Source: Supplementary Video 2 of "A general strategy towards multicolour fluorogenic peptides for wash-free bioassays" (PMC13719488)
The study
The authors make amino acids in which a fluorophore is joined directly to tryptophan, which is meant to quench it in water and let it emit in less polar or more viscous surroundings. They build these into peptides and test them as probes on live cells.

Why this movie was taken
It is one of three films, one per dye colour, testing such peptides on live E. coli. Peptide 23 carries an O-rhodamine amino acid at the N-terminal end of the sequence KKRFSFKKF, which has a reported affinity for lipid bilayers. It was added at 1 µM to bacteria on poly-D-lysine-coated chambers, and recording began immediately, with no pre-incubation or washing. Yellow is the peptide's fluorescence (excitation 554 nm); there is no other marker. Single panel, confocal microscope, 63× objective. The movie plays at 10 frames per second; the real interval between frames is not stated, and no clock or scale bar is visible in the frames supplied.

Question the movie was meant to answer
Where is the peptide's fluorescence in and around the bacteria, and how, if at all, does it change over time without washing?

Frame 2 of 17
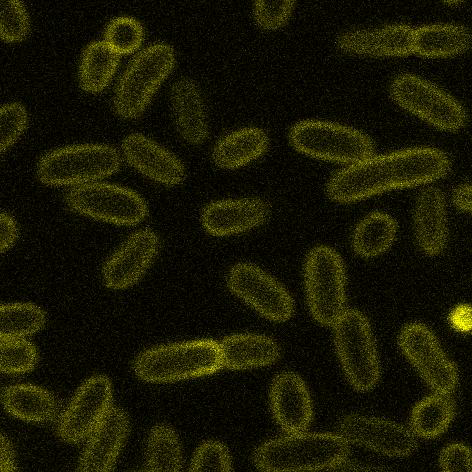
These are live *E. coli*, Gram-negative rods whose envelope has an outer membrane faced with anionic lipopolysaccharide, a thin peptidoglycan wall in the periplasm, and an inner membrane rich in anionic phospholipids. Peptide 23 suits that surface: its lysines and arginine should be drawn to the negative charge, while its phenylalanines can settle into lipid. Its rhodamine-tryptophan unit is meant to stay quenched in water and emit in a less polar or more viscous site.

In frame 1 no bacterium can be seen, so the cells add no detectable light of their own; by frame 2 peptide has arrived and nearly every cell carries a continuous, dim rim around a darker cytoplasm, with upright cells as rings. In other work rhodamine-labelled LL-37 also first coats *E. coli* weakly and evenly, which was put down to lipopolysaccharide binding (PMC5509375). The medium gains only a faint haze, roughly a tenth of a typical rim, as expected if unbound probe is strongly but not completely quenched. Outer and inner membranes lie too close to separate here, and faint interior signal could be out-of-focus envelope or a little peptide inside. One rod in an end-to-end pair has a brighter rim, about twice as strong at the end facing its partner, perhaps from differing envelope accessibility. One compact body is intensely bright throughout, possibly a damaged cell or peptide-laden debris.

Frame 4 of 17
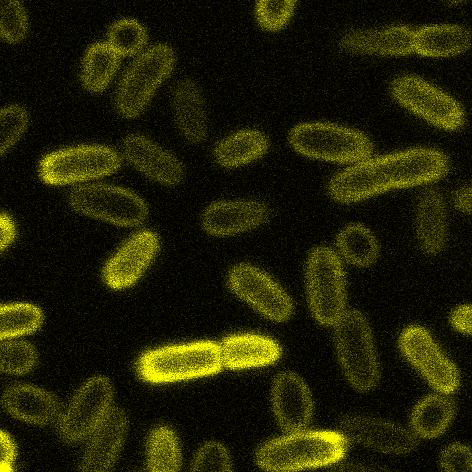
Individual bacteria are now taking up the peptide signal abruptly and out of step with one another, which looks more like a local change in each envelope than uniform, gradual coating. In the end-to-end pair both rods load strongly within the same interval: in each the half beside the shared junction leads and the far end catches up by frame 4. Several other rods brighten at one pole before the signal extends along their sides, while many neighbours stay dim in the same dark medium.

Probably enough peptide accumulates to disrupt the outer membrane at one spot, opening the periplasm and inner membrane to more peptide. In other work rhodamine-labelled LL-37 enters *E. coli* at the septum, spreads slowly through the periplasm and becomes less quenched as it does so (PMC5509375), so brightening here could likewise mix uptake with unquenching. Interior signal also rises in some rods, though blur from their bright envelopes could contribute.

The earlier uneven rim now looks like the start of this transition. The compact bright body loses over a third of its signal and looks more like a rod's end, making debris less likely. One dim, loosely held cell tips upright and comes to rest against a rod, now seen as a ring.

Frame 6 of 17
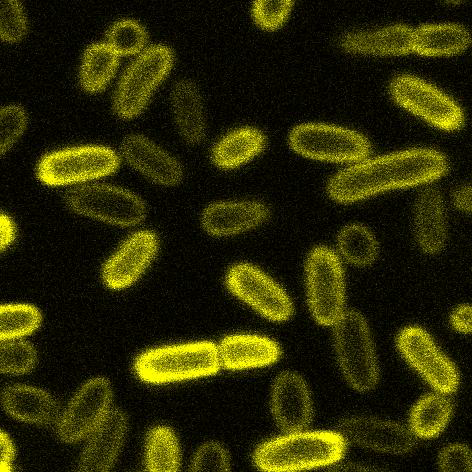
More bacteria are now accumulating peptide in their envelopes, each on its own schedule. The short rod and several oblique rods brighten step by step around their whole rims, and a rounded cell beside one of them brightens mainly late in the interval. Two rods that were brightest at one pole now carry strong signal along both sides, consistent with peptide spreading through the envelope from an initial entry site, or with the breach itself widening. Others stay dim despite crisp rims, so focus alone cannot explain the differences; outer-membrane state or growth stage may set how soon each cell yields.

My earlier contrast with gradual coating was too sharp: many cells show graded increases, so cooperative binding without an outright breach remains possible. Even the brightest pair keeps an interior darker than its rim, so the peptide still favours membrane over cytoplasm. No cell visibly shrinks or lyses, and the medium stays dark.

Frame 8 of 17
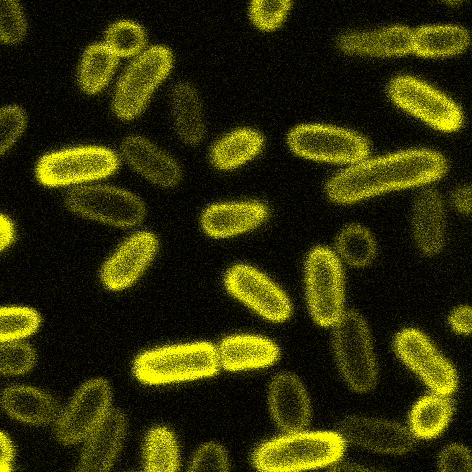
A previously dim rod in the middle of the group now undergoes the transition, and its order favours a local entry site. Peptide signal first rises most clearly at one pole, then strengthens along both sides and around the far pole, while the cell interior stays darker than the rim. Uniform cooperative binding would not readily explain that polar start. More likely, the outer membrane yields at the pole and peptide spreads through the periplasm or along the membranes, though a widening breach would look similar.

The rounded cell beside an oblique rod keeps brightening around its whole rim, and the upright cell in the group of three gains signal more modestly. The earliest-labelled pair changes little, perhaps nearing saturation of its binding sites, although clipped brightness could hide further uptake. Dim rods persist right against bright ones, so resistance seems to belong to each cell's envelope rather than to local peptide supply.

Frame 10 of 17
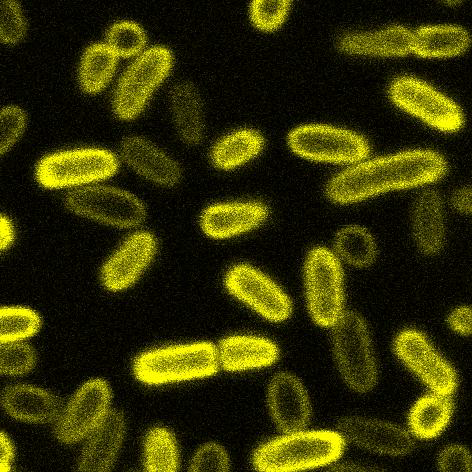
Peptide uptake is slowing across the field but has not stopped, and one dim bacterium now makes the transition. In an oblique rod within a dim cluster, signal jumps first at the pole away from its overlapping neighbour, then strengthens along the sides toward the other end, so the rim as a whole gains about 40% over this interval. That is another polar start, again favouring local entry. The earliest pair gains almost nothing, while the central rod and several mid-brightness rods still climb by roughly 10 to 20%. Bright envelopes outshine their interiors, with no sign of cells shrinking or lysing.

Early-labelled bacteria may therefore be close to filled, although clipping hides small gains, while the dim ones have not crossed their threshold. The labelled cells could also be draining the 1 µM supply: in other work, *E. coli* that absorb LL-37 spare their neighbours this way (PMC6298785). The faint haze of the medium gives a weak test. It has dropped by about a fifth since frame 2 while the cells brightened, the direction that depletion predicts, though bleaching or focus could also lower it. My earlier emphasis on each cell's own envelope was therefore too exclusive; a falling shared supply could help keep the dim cells dim.

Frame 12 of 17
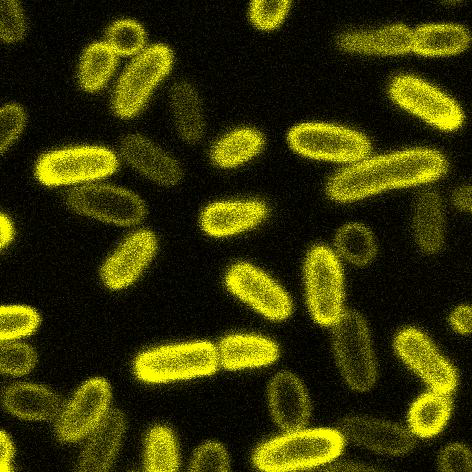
The bacteria now hold a spread of peptide loads, and cells in the middle of that range are still gaining. The lower-left oblique rod adds about another fifth, strongest still at the pole where its loading began. Several mid-brightness rods gain around a tenth, and a dim cell cut off by the edge of the field starts a slow rise. The brightest rods keep their signal, so peptide must be held in the envelope or replaced as fast as it leaves; steady fluorescence cannot separate these. Little is evidently passed on, because dim cells touching bright ones barely change, and the upright cell beside a bright rod remains a faint ring. That fits peptide bound tightly inside the loaded cells, with too little free peptide to push most others over their threshold, though sturdier outer membranes would give the same picture.

The interiors of a few short rods look slightly fuller, but their rims also soften, so a small focus shift explains this as well as peptide entering the cytoplasm. Cell outlines remain intact, without visible lysis, although intact shape does not show that the membranes are still sealed or the cells alive.

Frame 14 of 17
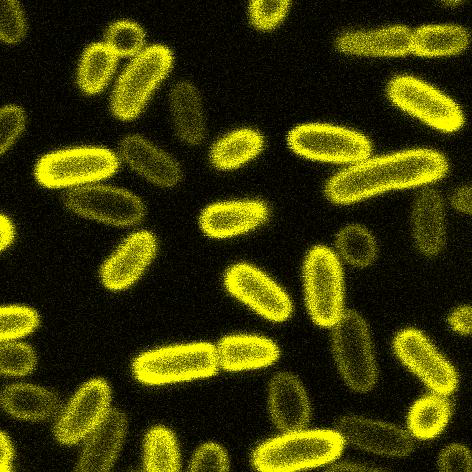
One more bacterium is loading late: the dim cell cut off by the edge of the field brightens by about 30%, well beyond its dim neighbours, so some envelopes are still yielding. The other loaded cells hold the peptide mainly in their envelopes, and the remaining dim cells do not cross. Rims sharpen and brighten together in many flat-lying cells while interiors darken, most clearly in the short central rods, whereas upright cells change by only a few per cent. Refocusing explains that shared change better than fresh uptake. My earlier hint of fuller interiors is therefore better read as out-of-focus envelope than as peptide entering the cytoplasm.

That bears on how far the peptide gets. Once LL-37 breaches the inner membrane, it can flood the cytoplasm and probably binds its anionic DNA and ribosomes (PMC6338858). The darker interiors here suggest the inner membrane still holds most peptide back, although peptide inside could be quenched and go unseen. It also loosens the LL-37 comparison, since absorbing cells in that work store much of the peptide in the cytoplasm (PMC6298785); any draining here would probably rely on the membranes and periplasm.

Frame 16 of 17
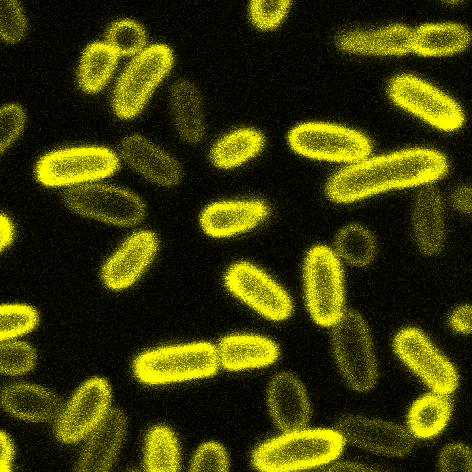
Most bacteria hold their peptide loads almost unchanged, so for them binding has either balanced release or nearly stopped. The exceptions are slow: the cell at the edge of the field keeps loading, by about a sixth, and the upper-right end-to-end pair creeps up by 5 to 9%. No other dim cell begins loading and no bright cell loses its rim. The medium stays dark, so the contrast survives without washing.

Some cells stop at intermediate levels. The upright cell in the group of three, whose ring is little affected by focus, has hardly changed since about frame 9 at well under the signal of the brightest rods. An all-or-none breach followed by complete filling would not readily leave a cell there. It probably stopped partway as free peptide ran low, or its envelope offers fewer accessible sites.

Interiors remain darker than rims, again placing most emitting peptide at the envelope rather than in the cytoplasm. No cell visibly elongates, divides or lyses, but with the frame interval unknown, this cannot show whether growth has stopped.

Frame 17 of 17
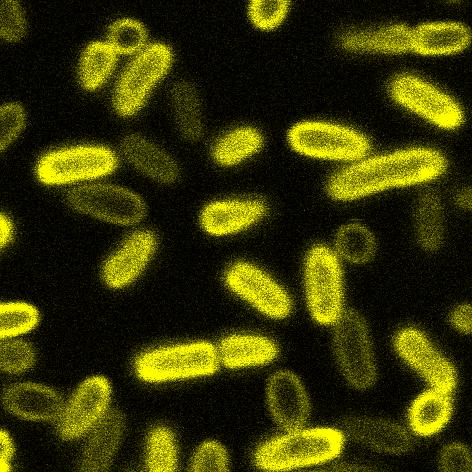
The bacteria end the film with nearly the same division of peptide: loaded cells stay loaded, dim ones stay dim, and no new cell begins the transition. Several rods now look more filled and slightly dimmer, but their rims soften at the same time and the upright cells change little, as expected if focus moved toward the top or bottom of cells lying flat. The upright cells provide a useful check, because their walls run along the focal axis. In the group of three, the upright cell's rim has grown to about 1.7 times its frame 2 level, yet its centre is still only about a fifth as bright as the rim, as at the start. The bright rounded cell at lower right also keeps a darker centre, although that centre has risen somewhat more than its clipped rim, so a little peptide inside or a tilted wall is possible there. Peptide flooding the cytoplasm should have filled both, unless it is quenched there.

The peptide therefore remains mainly an envelope label, taken up cell by cell and then largely held against a dark, unwashed medium. A local outer-membrane breach probably explains the polar starts, but without a permeability or viability marker, neither membrane damage nor killing is shown.

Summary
E. coli* presents a negatively charged envelope that should attract the cationic, phenylalanine-rich peptide 23, whose rhodamine-tryptophan unit is meant to emit only once it leaves water for a lipid or viscous site. Times are frame numbers, because the real interval is unknown. Frame 1 shows no cells; by frame 2 nearly every cell carried a faint rim against dark medium. Between frames 2 and 8, individual bacteria loaded strongly and out of step. Several brightened first at a pole, and the earliest pair from its shared junction, then around the whole envelope; others rose evenly. Loading then slowed, but one dim rod loaded from a pole after frame 8 and a cell at the edge of the field kept loading from about frame 10 to 16. Bright, intermediate and dim cells ended side by side. Late changes in rim sharpness came mostly from focus. A likely mechanism is that peptide builds up on the outer membrane, breaches it locally in some cells and reaches more binding sites beneath. Cooperative binding without a breach remains possible, and falling free peptide may explain the slowing. No lysis was visible, but killing was not tested.

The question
The peptide's fluorescence lies mainly in the bacterial envelope. The medium shows only a faint haze, absent in frame 1 and about a tenth of a typical rim at frame 2, as expected if free probe is strongly quenched. Emission rises from thin, faint rims (frame 2) to strong rims in many but not all cells (frames 6 and 10), then changes little in most (frames 14 and 17). The movie answers this clearly for envelope versus medium and for the order of change. It answers only partly for finer location: the two membranes cannot be separated, blur adds to interior signal, and quenched peptide inside would be missed. Brightness mixes peptide amount with its surroundings, clipping in the brightest rims hides late gains, and rates cannot be given.

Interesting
First, the haze of the medium falls by about a fifth from frame 2 to frame 10 while cells brighten. Loaded cells may be draining free peptide, as reported for LL-37 (PMC6298785). Confidence is low, since the haze partly recovers when focus changes at frame 14; vary cell density, or add fresh peptide once loading slows. The dim cells do not lose signal meanwhile: their rims rise slightly from frame 2 to frame 6.

Second, entry has a place. The earliest pair loads from its junction outward, and at least five rods start at one pole; companion films of two differently coloured peptides also show cells loading one by one. Rhodamine-labelled LL-37 enters at septa (PMC5509375). Yet touching cells can differ, since another end-to-end pair ends bright and dim. The starts are clear, their cause a guess; follow lineages with a division marker and periplasmic and cytoplasmic reporters.

Third, the compact body brightest at frame 2 loses over a third of its signal by frame 4, then stays fairly steady until frame 16, while others gain. It may have released peptide, bleached or tilted out of focus. Confidence in the cause is low; z-stacks with a viability dye and varied illumination would help.

